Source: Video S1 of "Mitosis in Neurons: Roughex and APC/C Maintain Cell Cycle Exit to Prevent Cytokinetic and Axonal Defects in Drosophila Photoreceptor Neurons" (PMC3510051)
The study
The authors study how developing photoreceptor neurons of the Drosophila eye control their cell cycle. They examine the R8 photoreceptor class in larval eye discs mutant for roughex (rux), which encodes an inhibitor of a cyclin-dependent kinase, using fixed tissue and living cells separated from the disc.

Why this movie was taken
It belongs to the cell dissociation experiments, in which living eye discs are digested with trypsin so that individual R8 cells can be viewed apart from their neighbours. The discs are rux mutant (the caption prints "ruc", apparently a typing error). R8 cells express membrane-targeted CD8:GFP under the 109-68-Gal4 driver (green); DNA is stained with the live dye Draq5 (apparently the red channel). Single panel, epifluorescence on a DeltaVision Core microscope, 36 frames. No clock or scale bar is visible; frame interval and scale are not stated.

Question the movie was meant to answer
After dissociation, what happens over time to the shape of a GFP-labelled R8 cell and to the DNA-stained material associated with it?

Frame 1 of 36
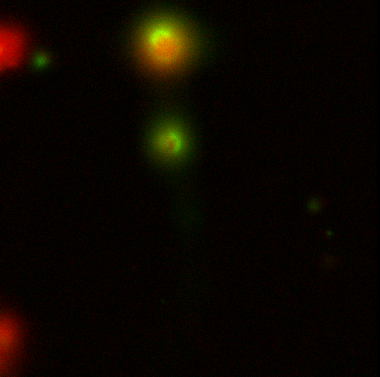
R8 is the founding photoreceptor of each ommatidium: it leaves the cell cycle, arrests in G1 and sends an axon toward the brain while its nucleus stays in the cell body. Roughex helps hold that arrest by restraining mitotic Cyclin A-Cdk1 activity, so R8 cells in rux mutants may re-enter the cycle after they have begun to differentiate as neurons. Within the intact disc, packed neighbours make it hard to tell which DNA belongs to which R8. Trypsin cuts the adhesion proteins and frees the cells, CD8:GFP marks R8 membranes, and Draq5 marks DNA.

At the start, two rounded bodies carry R8 membrane. The larger has strong DNA staining with CD8:GFP concentrated to one side, as if a nucleus fills most of it. The smaller has a membrane crescent around a much weaker DNA signal, so it could hold less DNA or simply lie at another focal depth. Only very faint haze lies between them, and a dim GFP smear trails beyond the smaller one, possibly an out-of-focus process. Whether they are two R8 cells or linked parts of one is unresolved. The DNA-rich bodies at the edge of the field lack obvious CD8:GFP and are probably non-R8 cells; the small GFP specks are probably membrane fragments.

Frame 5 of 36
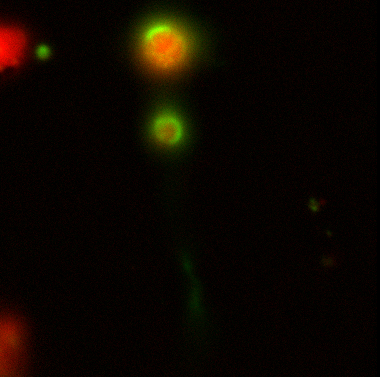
The smaller R8-labelled body drifts steadily toward the larger one, which barely moves. That could mean a membrane tether is shortening between them, but a loose cell carried by fluid would look the same, and no clear bridge is visible yet.

The smaller body's CD8:GFP crescent now reads as a nearly complete membrane ring around a Draq5-stained centre. Its DNA signal stays weaker than the larger body's now that both are sharper, so focus alone is a less likely explanation. It may hold less DNA, though Draq5 can also stain cytoplasm faintly. The larger body's DNA fills most of its profile, with membrane capped on the side away from its partner. Unattached specks sharpen too, so much of this is a focus change rather than remodelling.

Beyond the smaller body, the dim smear resolves into a thin, wavy GFP strand without visible DNA, probably a flexible axon or membrane process. It shifts between frames, as if swaying through the focal plane, so growth cannot be inferred.

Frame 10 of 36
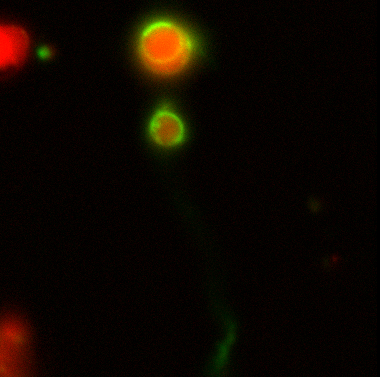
The smaller R8-labelled body has stopped approaching and now sits almost still beside the larger one, which weakens the idea of a steadily shortening tether. Its CD8:GFP sharpens into a nearly closed ring around a smooth, weakly Draq5-stained centre, with a small peak of membrane facing the larger body. That peak could be the base of a fine neck joining the two, but the gap still shows no continuous bridge.

The larger body now resolves into a bright, round Draq5-rich core, probably an intact interphase-like nucleus, bounded by a thin rim and a dimmer outer zone that may be cytoplasm or blur. Its GFP also brightens on one flank. Since specks elsewhere fade meanwhile, focus explains much of this change.

The DNA-free strand can now be traced faintly back toward the smaller body, so it is probably that body's axon-like process. Its far part swings sideways while both bodies hold still, suggesting a flexible process moved by fluid rather than growing.

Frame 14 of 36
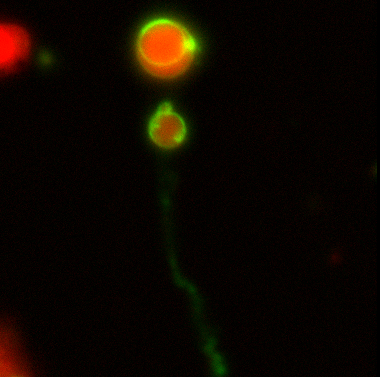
The smaller R8-labelled body and its DNA-free strand now look like one unit, a cell body with an axon-like process: CD8:GFP can be followed almost unbroken from near the body's far side along the strand. The strand sweeps sideways and changes its kinks from frame to frame while the body stays put, so it is still probably a slack process moved by fluid, with no evidence of growth.

The peak facing the larger body sharpens into a small membrane-bounded knob. It appears to end blindly, with a dark gap beyond it, so it could be a bleb or the stump of a retracted neck; a bridge too thin or out of focus is still possible. Local thickenings inside the membrane ring are probably internal membranes pressed aside by the weakly Draq5-stained centre.

The larger body gains a compact CD8:GFP spot on its flank, perhaps folded membrane coming into focus. Its core stays round and uniformly stained, without visible condensed chromosomes, and no DNA-stained material passes between the bodies.

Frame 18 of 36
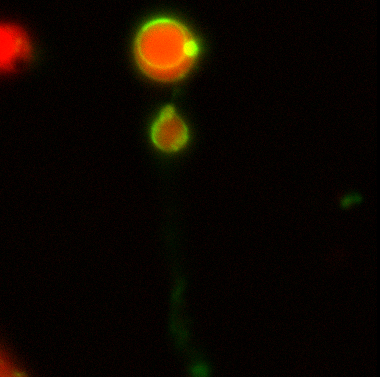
The two R8-labelled bodies may be physically joined after all: late in this interval a very faint wisp of CD8:GFP appears in the gap, running from the smaller body's knob toward the larger one. This weakens the earlier reading of the knob as a blind bleb or stump. The knob also blends into the body, giving it a teardrop outline, as expected if it is the base of a thin membrane neck. That neck could be an intercellular bridge left by incomplete division or a process drawn out of one cell body. The gap does not close, so the neck is not visibly shortening, and changing focus could produce both the wisp and the smoother outline.

Draq5 signal fills the knob at roughly four-fifths of its strength in the smaller body's centre, though none enters the thread. A dye that leaks into cytoplasm (PMC6339324) could give this even filling, so the smaller body's stain need not be a nucleus. The larger body's DNA-rich core stays unchanged.

At the opposite pole the axon-like strand briefly connects directly to the smaller body, strengthening their link, then swings and fades out of focus. The larger body's membrane spot becomes rounder and brighter, perhaps as a bleb or vesicle.

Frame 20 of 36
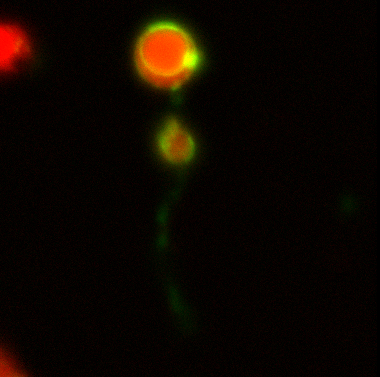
The two R8-labelled bodies now look more like parts of one connected chain. A thin CD8:GFP thread almost spans the gap, then a small membrane spot appears on the larger body where a faint thread segment meets it. The smaller body's strand runs on from its opposite pole. The smaller body could therefore be a daughter cell still held by a bridge, or a swollen part of one R8 cell between its nucleus and axon.

The strand itself changes. It had run out of view, but first shows a bright hooked end with a separate piece beyond it, then simply ends within view. Its distal part has probably broken off or folded back, although a stretch lifted out of focus could look the same.

Both bodies shift toward the strand while the DNA-rich cell at the edge stays put. The smaller one moves about twice as far and the gap widens slightly, so the neck is not contracting here; fluid may be pushing the chain.

Midway, Draq5 signal seems to spill out of the smaller body. It is back inside the membrane by the next frame, so the cell moved between the two exposures, with Draq5 recording the later position; DNA is not released.

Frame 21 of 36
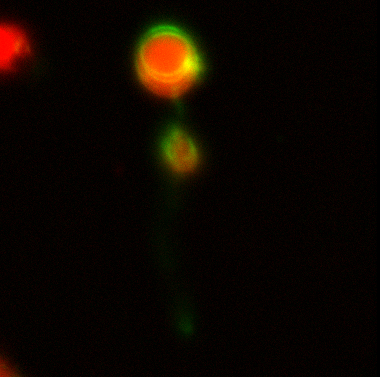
The two R8-labelled bodies now behave as a linked pair. They move together toward the axon-like strand by about the same amount, while the DNA-rich cell at the edge stays put, so the gap between them is essentially unchanged. A faint CD8:GFP thread nearly spans that gap, meeting the larger body where the membrane spot appeared earlier. This strengthens the case for a thin membrane neck, though shared flow could also carry two separate bodies together. It does not distinguish a bridge left by division from a process of one R8 cell.

In both bodies the Draq5 signal is displaced ahead of the membrane signal in the direction of travel. They therefore probably moved between exposures, and DNA is not leaving either body; the smaller one's more oval shape may also be motion blur. The larger body's DNA-rich core remains round.

The strand mostly fades from focus, but its far end barely moves as the bodies approach, suggesting slack or perhaps attachment there.

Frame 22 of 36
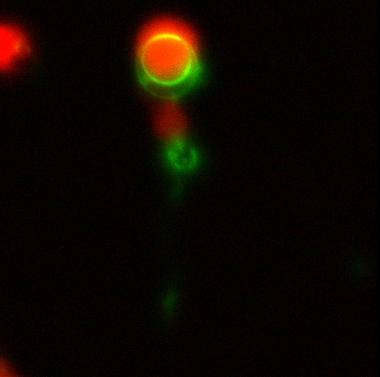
The smaller R8-labelled body has probably begun to close on the larger one. In both bodies the Draq5 signal is displaced away from the axon-like strand, opposite to the previous offset, while the DNA-rich cell at the edge keeps its place. If Draq5 again records the later position, both bodies sprang back between the exposures, the smaller more than twice as far, and the distance between their centres fell by about a quarter.

An oval Draq5 patch therefore sits in the gap beside an almost empty CD8:GFP ring. It looks like DNA leaving its membrane and crossing the neck. Because the larger body is offset in the same direction, movement of the whole body is the simpler reading, but the two exposures cannot show whether membrane and contents travelled together.

The larger body's GFP now shows a sharp inner ring within a fainter outer outline, probably perinuclear membrane carrying CD8:GFP inside the cell surface. That would place an intact, off-centre nucleus above a cap of cytoplasm facing its partner.

The strand's base still leaves the smaller body at the opposite pole, but its bright far tip has shifted toward the pair, which weakens the suggestion that this end is attached.

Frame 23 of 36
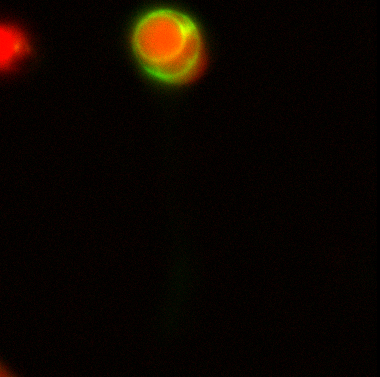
The smaller R8-labelled body has merged into the outline of the larger one: it and the gap are gone, and the larger body has a dimmer Draq5-stained lobe beside its nucleus, partly ringed by CD8:GFP. The larger body's total membrane signal rises by about a quarter, roughly three-quarters of what the smaller body had carried. That fits the smaller body being drawn against, or back into, the larger cell, and makes loss by drifting away unlikely.

The axon-like strand did not recoil with it. A very faint, out-of-focus line now runs from the larger body to a far end close to where the strand ended before, so the visible strand is about half as long again and crosses the place the smaller body occupied. The smaller body therefore probably travelled along a process that remained in place, as a swelling or displaced nucleus in one R8 cell's own axon would. A separate daughter carrying its own strand should have dragged that strand inward, unless the strand was slack enough to stretch.

The nucleus stays round and distinct from the dim lobe, so nuclear fusion is not shown, and overlap cannot prove that the cytoplasms have merged. Elastic recoil or contraction could drive the closure; neither is reported here.

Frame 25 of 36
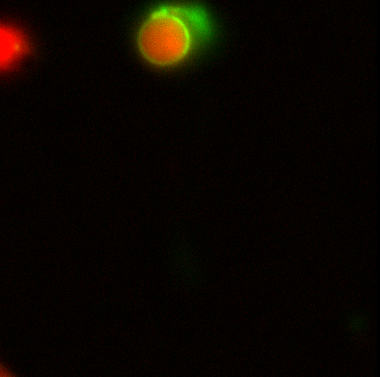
The R8 cell is now probably rolling as a unit. The lobe that formed when the smaller body closed in stays attached and swings around the larger body's nucleus, from its strand-facing side to its flank and then to the opposite side, while the nucleus barely moves. The gap does not reopen.

Midway, CD8:GFP outlines nucleus and lobe with one nearly continuous contour, as expected if the smaller body has been drawn back into one cell, though two tightly pressed cells could look similar. The lobe's Draq5 signal is weaker than the smaller body's had been and falls off smoothly from the nucleus without a second peak. It therefore looks more like cytoplasm than a second nucleus, although focus limits that reading. The nucleus stays round, but its Draq5 signal dims while the edge cell holds steady; it takes up no visible DNA and has perhaps turned to another depth.

The axon-like process is still attached midway: a faint line runs unbroken from a membrane spot on the lobe to a bright far tip. By the end that far part lies nearly one nuclear diameter closer to the cell and the line is barely traceable, so the process is either shortening or tilting in depth.

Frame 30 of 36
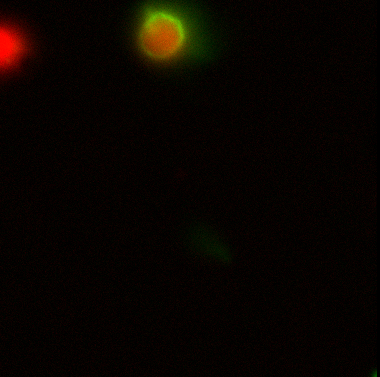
The R8 cell stays compact after the collapse: the gap does not reopen, and no second DNA-stained body reappears beside the single round nucleus. This fits the smaller body having been drawn back into one cell, though a partner hidden above or below the focal plane is not excluded.

The lobe quickly loses definition, leaving a DNA-free CD8:GFP haze that shifts from the strand-facing side to the flank. It is probably out-of-focus cytoplasm or the base of the axon-like process swaying as the cell rocks. The membrane folds on the pole away from the strand flatten into a thick crescent with one small peak, perhaps slack membrane settling around the nucleus, or simply a new optical section. The nuclear profile shrinks slightly. Draq5 and CD8:GFP both fall by nearly a third, against about a tenth in the edge cell, so the whole R8 cell is probably leaving focus rather than losing DNA.

The axon-like process is linked to the cell by a last faint trace early on. After that only a compact remote piece remains, still near its earlier place, which then sharpens and changes tilt. The process has therefore probably broken into a short stump and a loose far piece, unless the connecting stretch is merely out of focus.

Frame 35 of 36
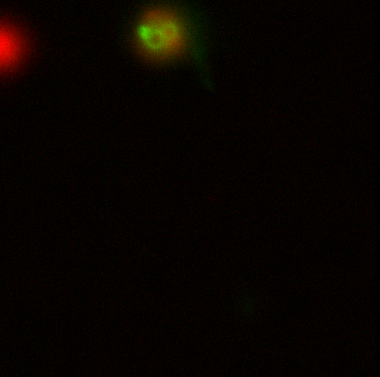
The R8 cell keeps a short process after the collapse. By the end, a tapering, DNA-free strand of CD8:GFP leaves its flank where only haze was visible before, so that haze was probably the out-of-focus base of an axon-like process. It appears within a single frame, more likely by swinging into focus than by growing.

The cell body stays rounded and no second DNA body returns, which still fits one R8 cell that drew in its swollen part. Its nuclear profile first shrinks by about an eighth, while small CD8:GFP rings and a bright spot come into view over it, as expected if the focal plane nears one face of the cell and cuts folds or blebs of surplus membrane. In the last frame the Draq5 profile abruptly broadens, dims and shifts while the rings keep their earlier pattern. The cell therefore probably turned between the GFP and Draq5 exposures. This argues against progressive nuclear shrinkage, and no DNA fragments appear.

The remote piece rounds up, drifts away from the cell by about one and a half nuclear diameters and fades without a visible link. It is therefore more likely a detached distal part of the strand than a stretch still joined to the cell.

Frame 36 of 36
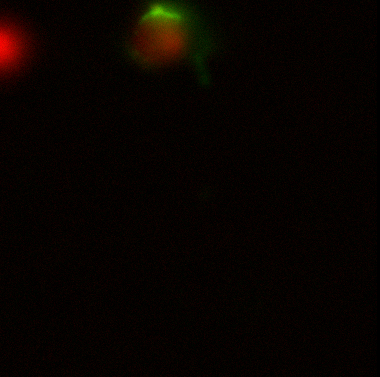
The R8 cell has most likely completed a turn that began between the previous frame's two exposures: the Draq5 profile is almost unchanged from the previous frame, but CD8:GFP has now caught up with it. The small membrane rings over the nucleus vanish, and a thick membrane crescent with one peak returns on the pole away from the process. The DNA-rich cell at the edge looks equally blurred in both frames, so the R8 cell turned or shifted in depth itself. The rings were therefore probably surface folds seen face-on, and the crescent is surplus membrane seen edge-on.

Draq5 fills one broad, soft-edged profile without fragments. It is somewhat brighter on the flank nearest the process, as if the nucleus sits off-centre, and nothing here suggests nuclear breakdown. The short DNA-free process persists on the same flank, its blunt tip slightly moved, which supports attachment but not growth.

The movie thus ends with one compact R8-labelled cell, one visible DNA body and a short process. Because the strand stayed in place when the smaller body closed in, a displaced nucleus or cytoplasmic swelling in R8's own process is favoured over a fully separate daughter, but a hidden or incompletely separated partner is not excluded.

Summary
R8 normally arrests in G1 as it becomes a neuron. Without Roughex, Cyclin A-Cdk1 is poorly restrained, so R8 may re-enter the cycle; trypsin then removes the neighbours that obscure its shape. In frames 1–14, CD8:GFP outlines a large body with a round Draq5-rich nucleus, a smaller body with weaker Draq5 signal, and a flexible, DNA-free, axon-like strand beyond it. A membrane knob on the smaller body faces the larger one. By frames 17–21 a faint thread nearly spans the gap and both bodies move together, so they are probably one chain; from frame 19 the strand's distal part is lost from view. At frames 22–23 the smaller body closes on the larger one, whose membrane signal rises by about a quarter, and a lobe appears beside the nucleus. The strand does not recoil with it: in frames 23–24 a faint line still runs from the cell to nearly the same far end. By frame 25 the lobe lies on the opposite pole. From frame 27 the strand's far part looks detached, and it drifts away by frame 35. The cell ends compact, with one visible nuclear profile, surplus membrane at one pole and a short process (frames 35–36). The frame interval is unstated, so no rates can be given.

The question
Partly answered. The GFP-labelled R8 changes from an extended chain to a compact, rounded cell with a short process. Frames 14 and 21 show the extended form, 22–23 the collapse, and 25 and 36 the result. The smaller Draq5-stained body probably returns to the larger one along a process that stays in place, but its stained contents cannot be followed afterwards: the lobe shows no second Draq5 peak, and a second nucleus could be hidden. The order of nucleus, thread, smaller body and strand fits a second nucleus lodged in the axon after mitosis without cytokinesis. A purely cytoplasmic swelling fits too; a bridged daughter is less likely but possible. No mitosis is visible.

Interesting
First, the smaller body closes in within about one frame after a long, nearly steady separation, while the strand's far end hardly moves. This could be elastic recoil or actomyosin contraction of a stretched neck, perhaps freed by loss of the distal strand a few frames earlier; I am fairly sure of closure, unsure of cause. Faster z-stacks with a myosin or microtubule inhibitor, or laser cutting of the neck or strand, would test it.

Second, the smaller body stains more weakly with Draq5 even in sharp focus (frame 14), and the stain also fills its knob (frame 18). It might hold less DNA, a decondensed or damaged nucleus, or only stained cytoplasm, since Draq5 leaks into the cytosol (PMC6339324); confidence is low. Histone-RFP with a lamin or nuclear-pore marker would show whether it is a nucleus, and integrated DNA measurements would give its content.

Third, CD8:GFP forms an inner ring close around the large nucleus, inside a separate outer outline (frames 22 and 24). It may be reporter in the nuclear envelope and endoplasmic reticulum, or surface membrane pressed against the nucleus; I favour the former. Co-imaging lamin, an ER marker and a surface dye would decide.

